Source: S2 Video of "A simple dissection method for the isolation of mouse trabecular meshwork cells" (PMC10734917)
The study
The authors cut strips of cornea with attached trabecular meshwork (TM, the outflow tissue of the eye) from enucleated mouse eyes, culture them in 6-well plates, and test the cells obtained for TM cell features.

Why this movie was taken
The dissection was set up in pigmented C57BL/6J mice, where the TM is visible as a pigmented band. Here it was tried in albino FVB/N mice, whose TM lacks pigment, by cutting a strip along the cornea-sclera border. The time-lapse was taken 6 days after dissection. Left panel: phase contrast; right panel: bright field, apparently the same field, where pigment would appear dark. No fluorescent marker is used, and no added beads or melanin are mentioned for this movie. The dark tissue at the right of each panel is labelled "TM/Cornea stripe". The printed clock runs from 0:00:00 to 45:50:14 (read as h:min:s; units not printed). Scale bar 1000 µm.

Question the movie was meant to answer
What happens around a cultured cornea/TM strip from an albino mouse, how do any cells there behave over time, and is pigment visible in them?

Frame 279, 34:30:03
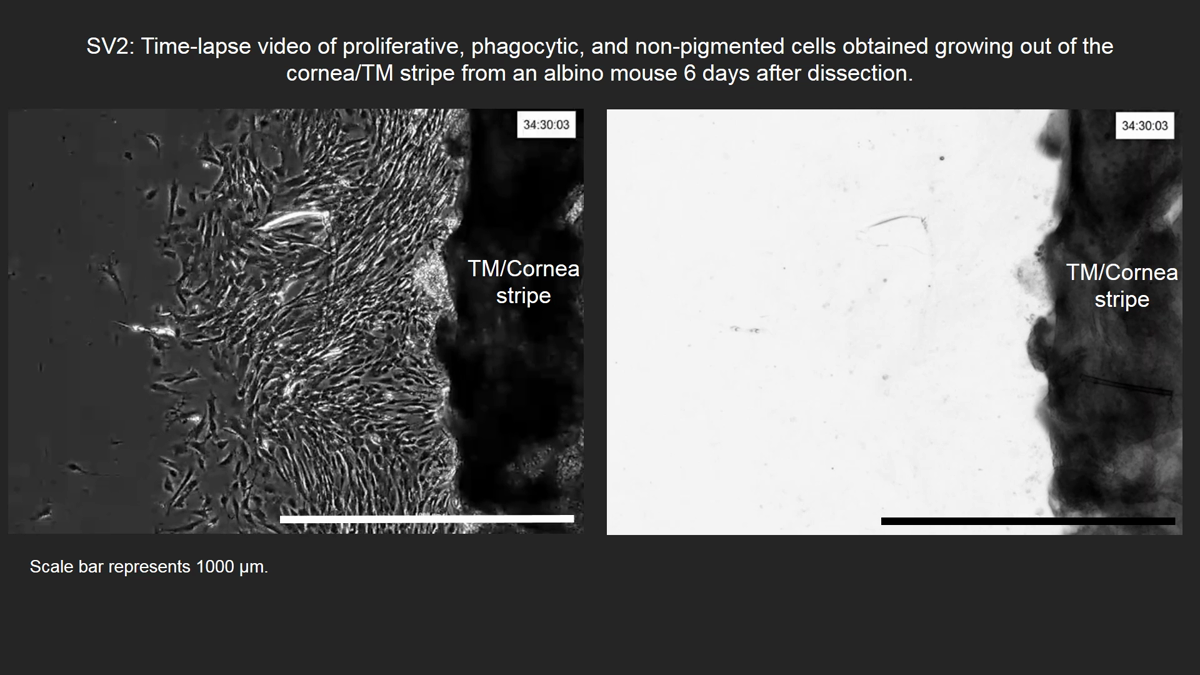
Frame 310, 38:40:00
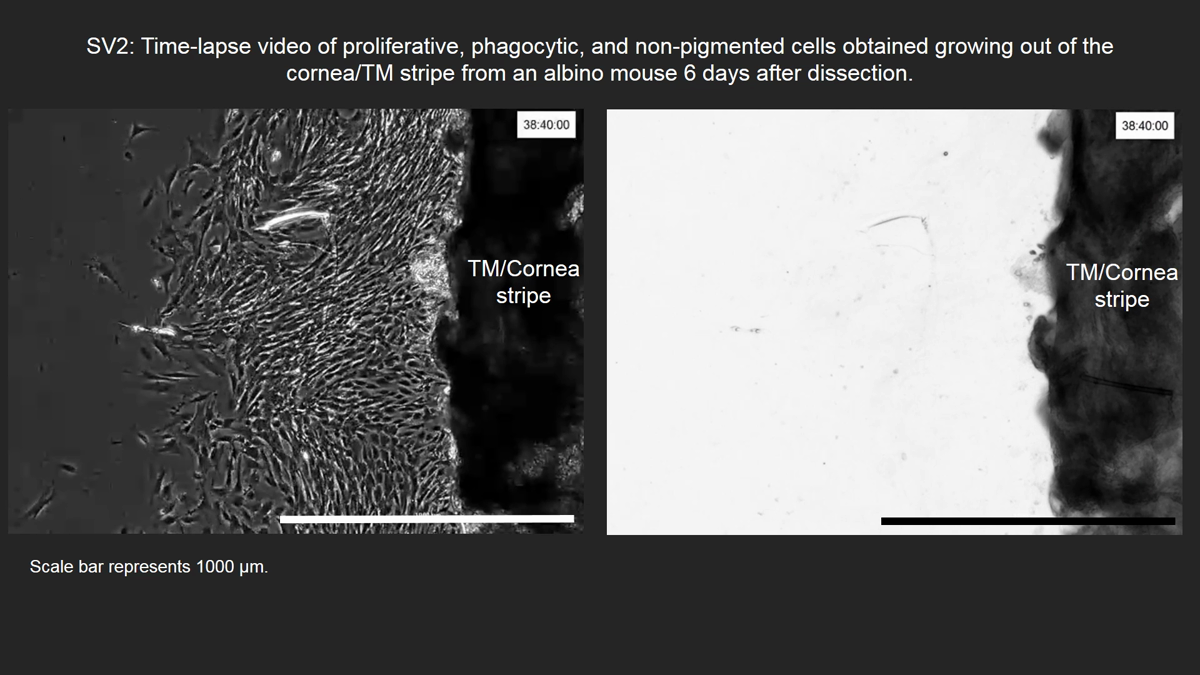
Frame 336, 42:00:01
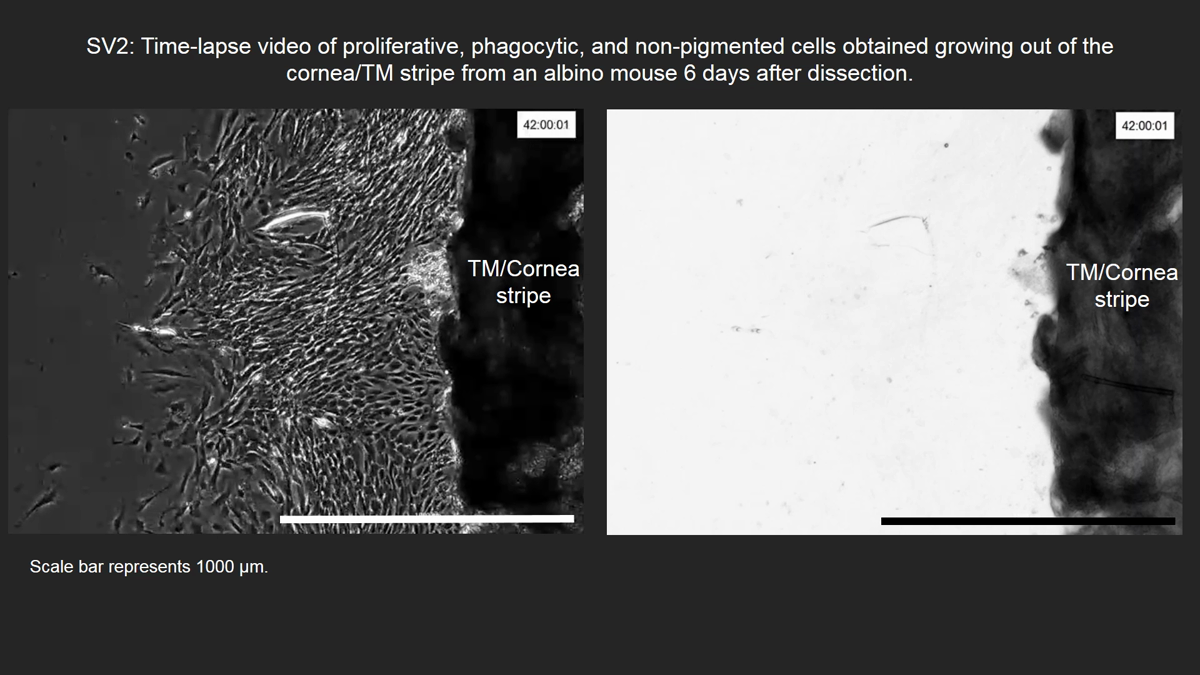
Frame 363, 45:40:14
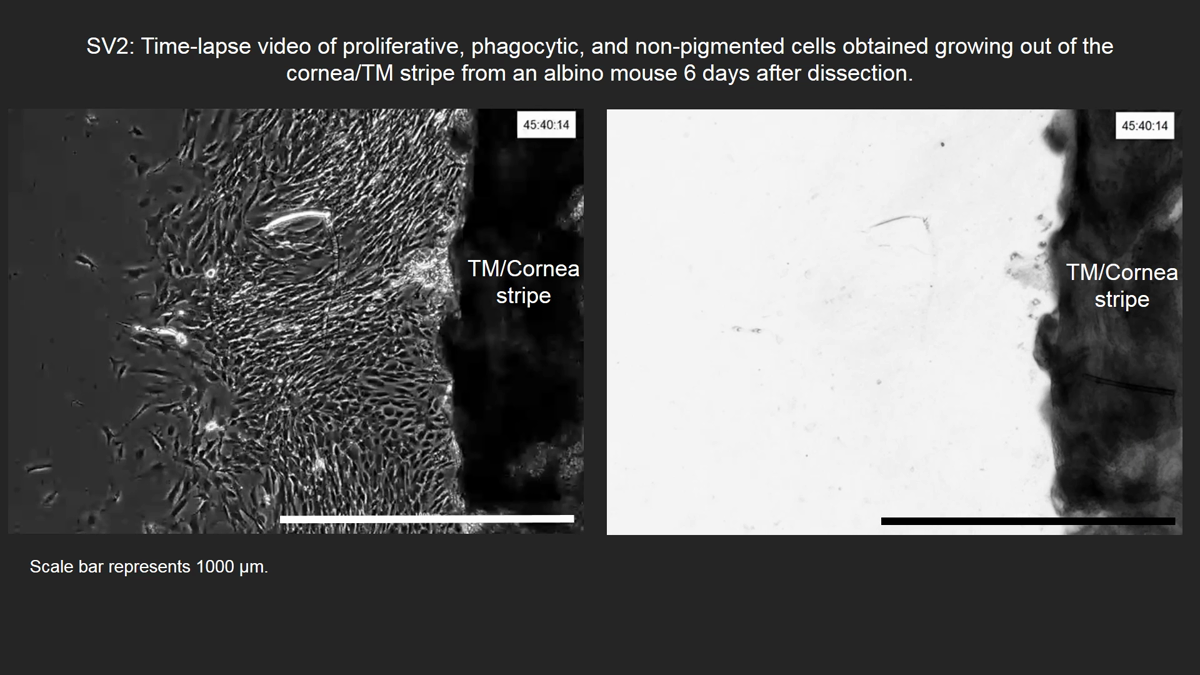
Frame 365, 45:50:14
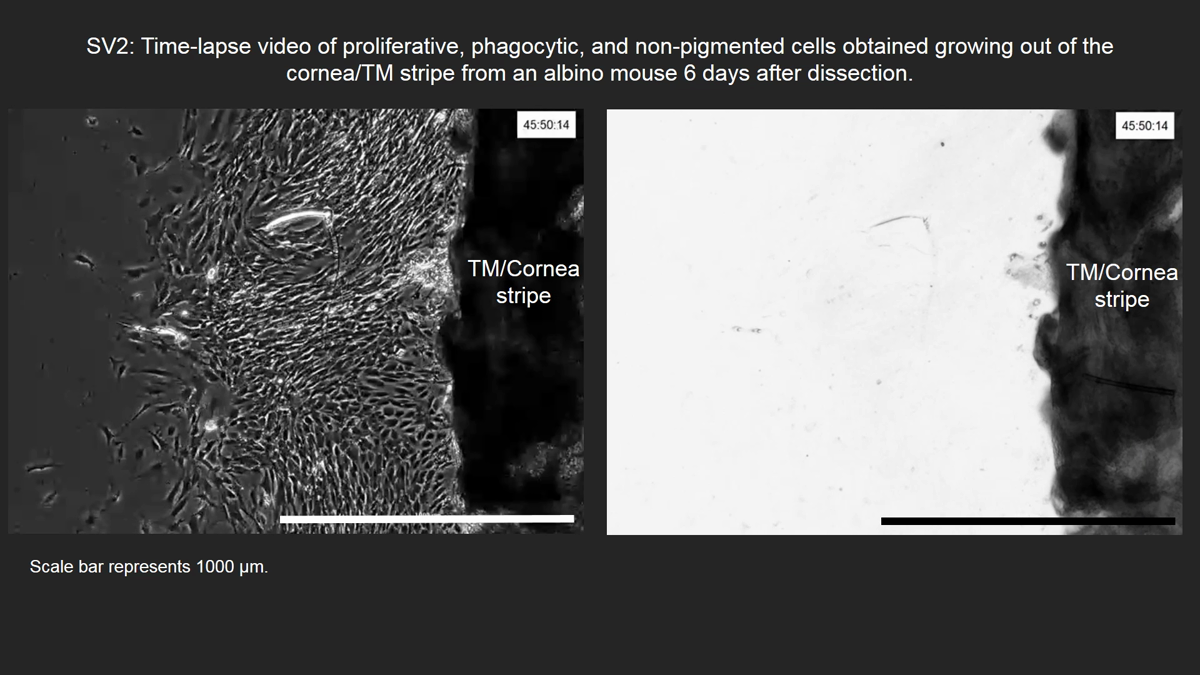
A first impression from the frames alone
A particle patch fixed for about 40 h is broken up within about 2 h once cells contract over it, leaving a granule-bearing cell. Frames: the scatter keeps its pattern from the start to 40:20. It is lost under cells by 41:30 to 42:00, and a compact cell with dark and bright granules is left by about 42:40. Earlier contacts over many hours left the pattern intact. Inference: cells gather the particles mechanically and may engulf some. The abrupt change after long tolerance suggests that a cell state, several cells together, or contraction is needed. It is the best candidate here for the phagocytosis named in the title, but drag or surface attachment is equally possible.

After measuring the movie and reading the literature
Stuck debris vanishes piecemeal as eye cells arrive
Two patches of debris stuck to the dish beside a cultured mouse eye strip stayed put for a day or more and then lost their pattern piece by piece as outgrowing cells moved over them; whether the cells swallowed, dragged or merely covered each piece cannot be told from this movie.

First, what this movie cannot test: nothing marks the inside of a cell, and most debris sites remain under cells until the end. Uptake is therefore untested, and loss and covering are not fully separable.

Ahead of the cell sheet lie small lumps of debris stuck to the dish. The reader saw one patch keep its pattern for about 40 hours, then break up within two hours and leave a granular cell. That is right for one of its three parts: the left cluster holds until 40:20 and is lost by about 41:30, and a drift-tolerant search does not find it again. The lower arm was lost from view around 32:00 and the upper arm was degraded by 39:40. Early contacts were mainly on the right side, so long tolerance of full coverage was not shown. A compact cell with granules is left there, but it passes through a phase-bright stage that a rounding or dying cell could also give, and a displaced dark chain lies beside it.

A second patch loses both measured parts near 31:00, so two of two patches reached by the front lost their pattern. A dark block that I first counted as a third case is gradually covered and reshaped, and is not counted. A count of 25 pieces first failed: none matched at the end, not even untouched ones. The left field had drifted by about 4 pixels, which my first drift check missed. With drift allowed, 3 of 6 untouched, 1 of 4 little disturbed and 1 of 15 heavily disturbed pieces still match; a looser rule chosen afterwards gives 6/6, 3/4 and 1/15. Loss or masking follows the cells.

In the pigmented-mouse movie S1, specks go along cell paths: 24 of 114 (21%) remain under a path, against 95-97% of 102 farther than 20 pixels away. A cruder total count showed no change.

The simplest reading is ordinary debris gathering by crawling cells able to phagocytose. The paper reports pigment uptake in S1, and melanin and 87.9% bead uptake by passaged albino cells, but describes no event in S2 in the passages read. Related lift-off and uptake are known in macrophages and human TM cells. A special state or collective contraction is not supported. pH-sensitive beads bound to the dish, with and without an actin inhibitor, would decide between uptake and dragging.

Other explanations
1. Dragging or folding into the sheet with no uptake: ~25%. For: displaced chain at f336-350, lumps of 10-17 µm. Against: S1 clearing and uptake assays show ability, not that it happened here.
2. Covering or compression hides debris that remains: ~15%. For: lower-arm recovery at f250, dark block still partly there at f320, failed first systematic run. Against: P1 left cluster does not return in 34 frames with a wide drift-tolerant search; untouched pieces remain matched under the same compression.
3. Field drift produced the loss: ~2%. For: 4 px drift missed at first. Against: the wide search allows +-9 px and the loss at P1 and P2 remains.
4. The compact granular cell is a rounding, dividing or dying cell unrelated to debris: ~40%, compatible with the main reading. For: phase-bright stage at f338-340, spread by f350.
5. Special trigger (state switch, several cells together, contraction threshold): ~5%. Against: 2 of 3 P1 parts and 2 of 2 P2 parts went earlier.
6. Enzymatic loosening: ~3%; not tested.

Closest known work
Nearest: PMC10734917 (source; opened passages, figures, S1): same cultures, released pigment taken up in S1, beads and melanin taken up by passaged albino cells. Left as new: only the timing of loss of 2 unpigmented debris patches in S2.
PMC7693753 (opened passages): live imaging of human TM cells with surface vesicles, some phagocytosis untreated, strong after netarsudil. Differs in species, cargo and drug.
PMC3791455 (opened passages): macrophage filopodial contacts lasting up to 40 min do not displace surface-bound bacteria; a lamellipodium underneath does. Differs in cell, cargo and time scale.
PMC3700899, PMC3329506 (not opened, search openings only): TM cells described as highly phagocytic.

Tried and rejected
Whole-patch correlation mixed masked and lost parts; two badly placed boxes there were meaningless and dropped. A third misplaced box in a check ('fibre bright', low even at f1) is ignored. A total speck count in a fixed S1 window showed no clear change (74 to 76). First clock crop misplaced. First systematic count in S2 failed its untouched control and was rerun with drift allowed. The bright-field drift figure (<=0.2 px) does not hold for the left phase field. The dark block was dropped as an example of clearance. Control C stays matched but weakened (0.54-0.64) with a cell beside it. Clumps 3 and 4 were faint; clump 3 fell at f191-199, and its piece at (99,281) is the one heavily disturbed piece still matched at the end under the loose rule.

